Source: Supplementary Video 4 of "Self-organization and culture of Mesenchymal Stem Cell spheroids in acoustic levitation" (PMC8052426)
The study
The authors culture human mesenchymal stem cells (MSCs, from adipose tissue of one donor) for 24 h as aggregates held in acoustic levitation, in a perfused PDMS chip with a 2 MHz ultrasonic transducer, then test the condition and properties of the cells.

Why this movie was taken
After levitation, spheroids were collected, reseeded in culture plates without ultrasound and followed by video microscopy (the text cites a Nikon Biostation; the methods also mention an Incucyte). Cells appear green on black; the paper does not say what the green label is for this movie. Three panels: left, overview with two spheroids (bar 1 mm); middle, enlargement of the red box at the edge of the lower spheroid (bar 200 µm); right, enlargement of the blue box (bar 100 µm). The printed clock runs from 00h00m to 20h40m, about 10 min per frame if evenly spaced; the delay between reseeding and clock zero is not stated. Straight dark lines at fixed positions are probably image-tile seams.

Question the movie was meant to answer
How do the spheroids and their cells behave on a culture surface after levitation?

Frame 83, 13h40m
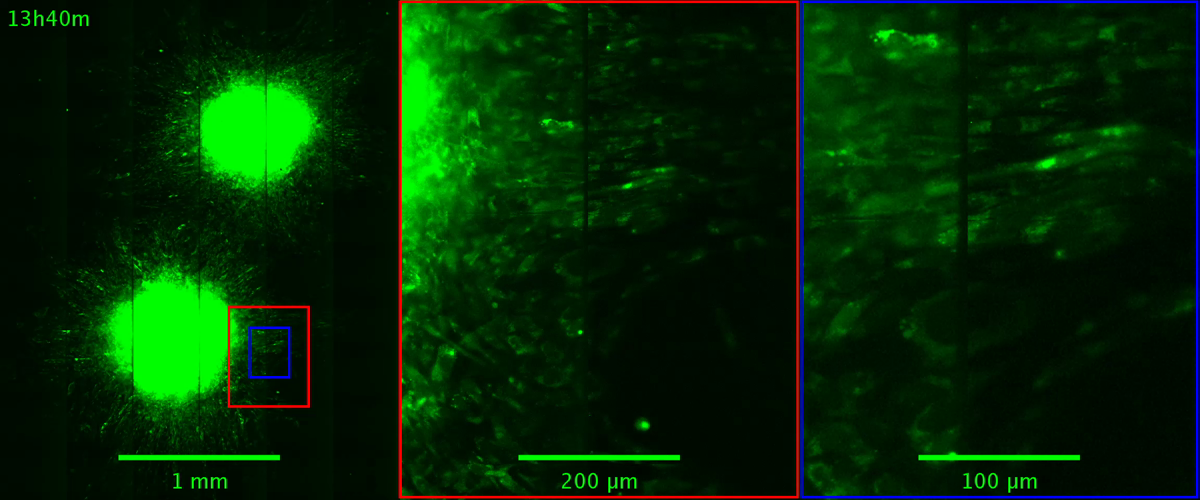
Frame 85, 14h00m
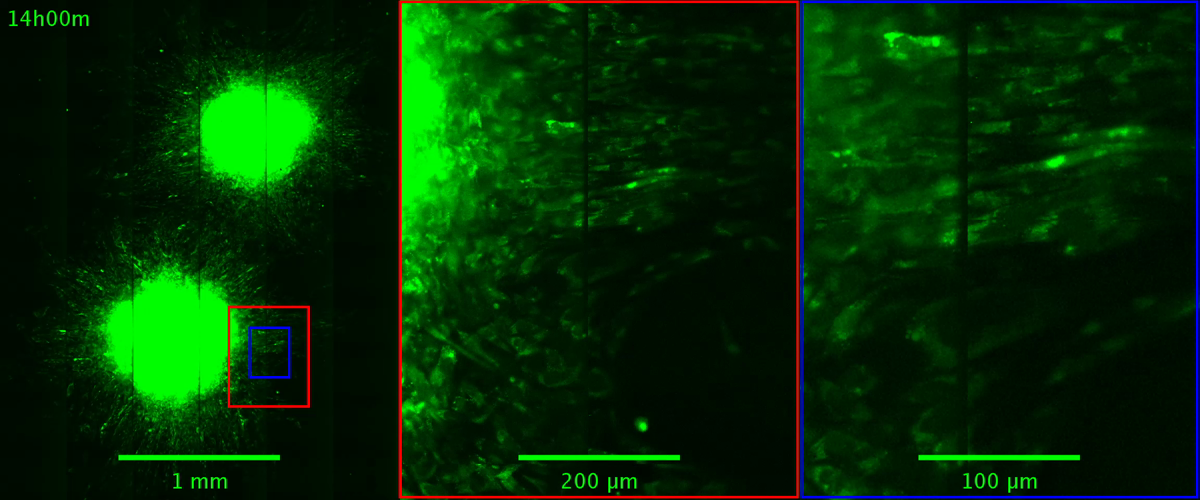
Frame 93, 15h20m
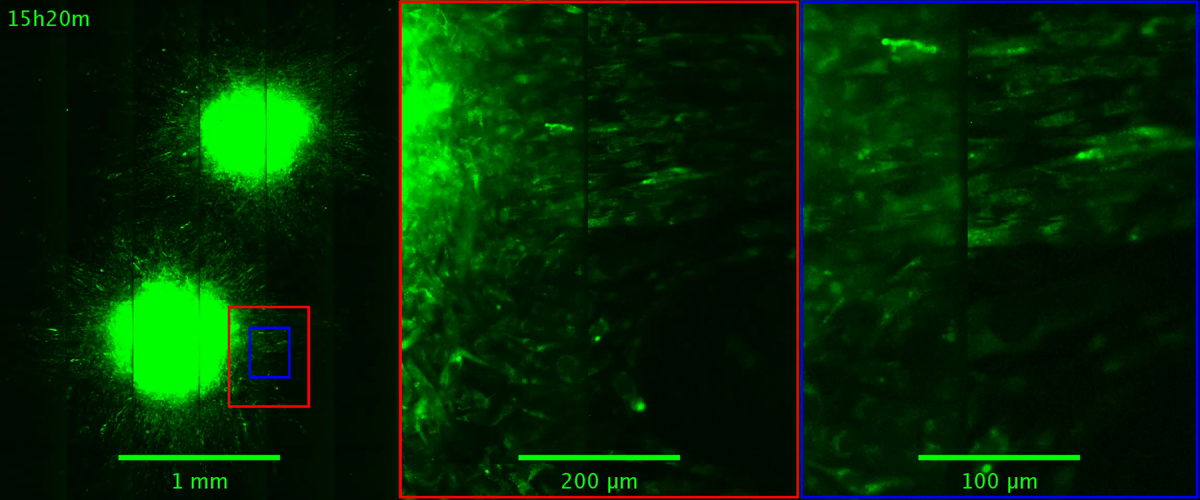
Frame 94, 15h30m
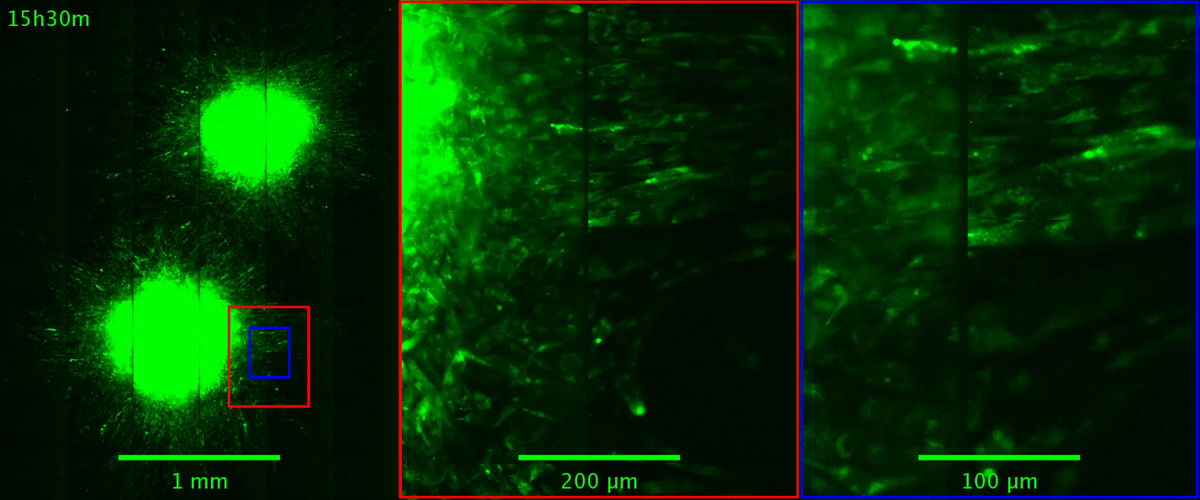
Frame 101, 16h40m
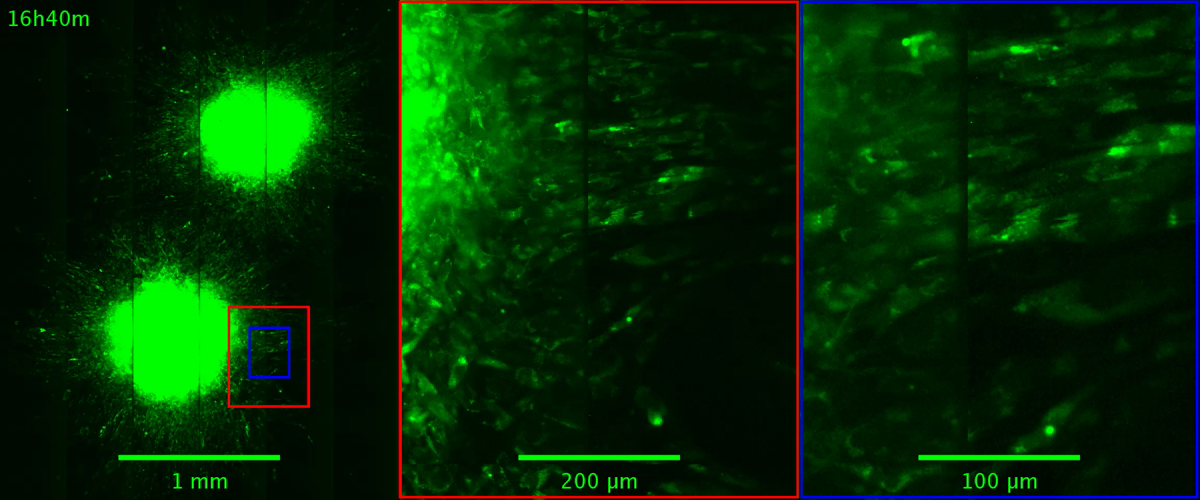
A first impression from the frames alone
A second bright cell appears just beyond the seam as the irregular cell shortens: possible division, fragmentation or separation of an overlapping pair. Seen: at 14h40m the bright irregular cell lies before the seam and nothing comparable is obvious directly beyond it. At 15h20m-15h50m a bright, punctate, elongated body emerges on the same line just past the seam. By 16h30m-16h40m the irregular cell is a short stub and the new body is a clear spindle moving ahead. My notes treated the shortening as contraction and the body ahead as an unrelated neighbour. Inference: the shared line, brightness, texture and timing also fit one object becoming two. Options are division without obvious rounding, a motile cytoplasmic fragment pinched off by failed rear release, or two overlapping bright cells sliding apart. The division my notes place beside this cell at about 16h20m is listed as a different stream cell and should be re-matched to this pair. A dim cell that brightened after crossing into a differently exposed tile is the main mundane alternative.

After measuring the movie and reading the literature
Second bright cell slides out past image seam
In this single event, a bright spindle that seems to bud from an irregular bright cell is more likely an overlapping neighbour sliding forward across an image seam, and the clear cell division seen nearby in phase contrast belongs to another cell about 30 µm away.

Cells leaving a reseeded spheroid stream to the right. One very bright, irregular cell sits just before a tile seam, and a bright spindle appears beyond it. Did one cell become two? This is one event, without a nuclear marker or raw tiles, and I could not identify a nucleus in the spindle.

The spindle is real: punctate past the seam from f90 and clear by f98-103. Two parts of the description need correcting. A dim process on the same line had crossed the seam by f84-85, 40-50 min before the stated onset, and its tip moves from x=988 to x=1040 between f86 and f94. And the irregular cell is not simply reduced to a stub: its bright label gathers at the rear while a dim body stays ahead and later crosses the seam as an oval.

Division can be tested, because Video 7 is the phase-contrast view of the same field. One division is plain there, rounded at f98, plate at f99, two daughters at f100-101, but in a cell about 30 µm away. Neither of the two objects in question rounds or cleaves. The division noted near 16h20m should stay with that other cell.

Label sums speak against a simple split, without proving it. The right side gained 23k by f90-92 with the irregular cell unchanged at 145k; overall 51k was gained against 28k lost. But the left does fall at f93-96, some of its pixels are clipped, and the last 10 px before the seam are nearly dark.

The likeliest account, about 70%, is an overlapping neighbour sliding ahead, its body arriving at a dark tile edge. A count made me lower this. Of 34 objects that emerge at the seam and continue, 26 have a precursor on the left and 8 do not (chance match 38%), so the seam does not usually hide cells completely, and this spindle's body was not resolved on the left, where the irregular cell covers it. The step at f90 is only 1.35x after background scaling, smaller than 60 of 867 band-frames nearby, so it needs no special cause. A granule seems to pass from the irregular cell's front to the spindle's rear, which fits a retracting tail but leaves pinching off or label transfer open.

The paper reports only spreading and proliferation; Figures 1 and 2 and the supplement do not show this event. Tile shading (PMC5472168), fragmentation (PMC4063953) and MSC migrasomes (PMC9926842) are known. Nothing new is established.

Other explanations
1. Division of the irregular cell: about 2%. FOR: same line and texture. AGAINST: no rounding in either channel in 0 of 2 objects; the 1 division seen here is another cell at x about 880, y about 80 (rounded f98, plate f99, two daughters f100-101, 16h20m-16h40m).
2. Motile cytoplasmic fragment pinched off: about 12%. FOR: thin punctate strand and granule in f94-98; left label falls at f93-96; no nucleus identified in the spindle. AGAINST: gain precedes and exceeds measured loss; strand already beyond the seam at f84-85; object about 60-100 px (37-62 µm) long and still moving at f125. Clipping and the dark band keep it open.
3. Dim cell only looking brighter in another tile: about 6% as the whole account. FOR: tile shading is real (background 40 to 22 from x952 to x964). AGAINST: the rise continues inside the right tile, whose background goes only 34 to 38 at f90; however that step is just 1.35x after scaling.
4. Transfer of labelled material between two cells: about 10%, alone or added. FOR: granule track, left loss. AGAINST: one event, 10 min sampling, dark gap, dense puncta.

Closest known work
Nearest opened: PMC5472168 (BaSiC, passages). Tile shading causes discontinuities in mosaics and skews single-cell intensity. Same kind of artefact; the difference is only the sample and that here it bears on a cell-pair reading.
PMC4063953 (passages opened): endothelial cells infected with a Bartonella mutant fail to release the rear and leave a fragment that moves for hours. Same as rival 2; differs in that the piece is left behind, whereas here the new object is ahead, and there is no infection.
PMC9926842 (passages opened): human bone-marrow MSCs make migrasomes on retraction fibres. Resembles the granule; no fibres or markers resolved here.
PMC10553821 (search abstract only): newly divided mesenchymal cells migrate fast; relevant only if the pair were daughters.
Left as new: nothing established.

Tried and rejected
'Many cells appear from nothing at this seam' (my first draft): counted and narrowed to 8 of 34. Sudden brightening at f90 as special: 1.35x after scaling, whereas 60 of 867 band-frames jump 1.4x or more. Texture cross-correlation for registration: scattered offsets, dropped for boxes, seam and landmark. Focus alone: right-tile sharpness 4.65 at f89 and 5.44 at f90, but 5.23 at f86 with peak only 145; it may contribute. Duplicated frames: none in f76-111, all differences above 3.8. Re-matching the 16h20m division to this pair: rejected. Exact label conservation: cannot be settled (clipping, dark band).

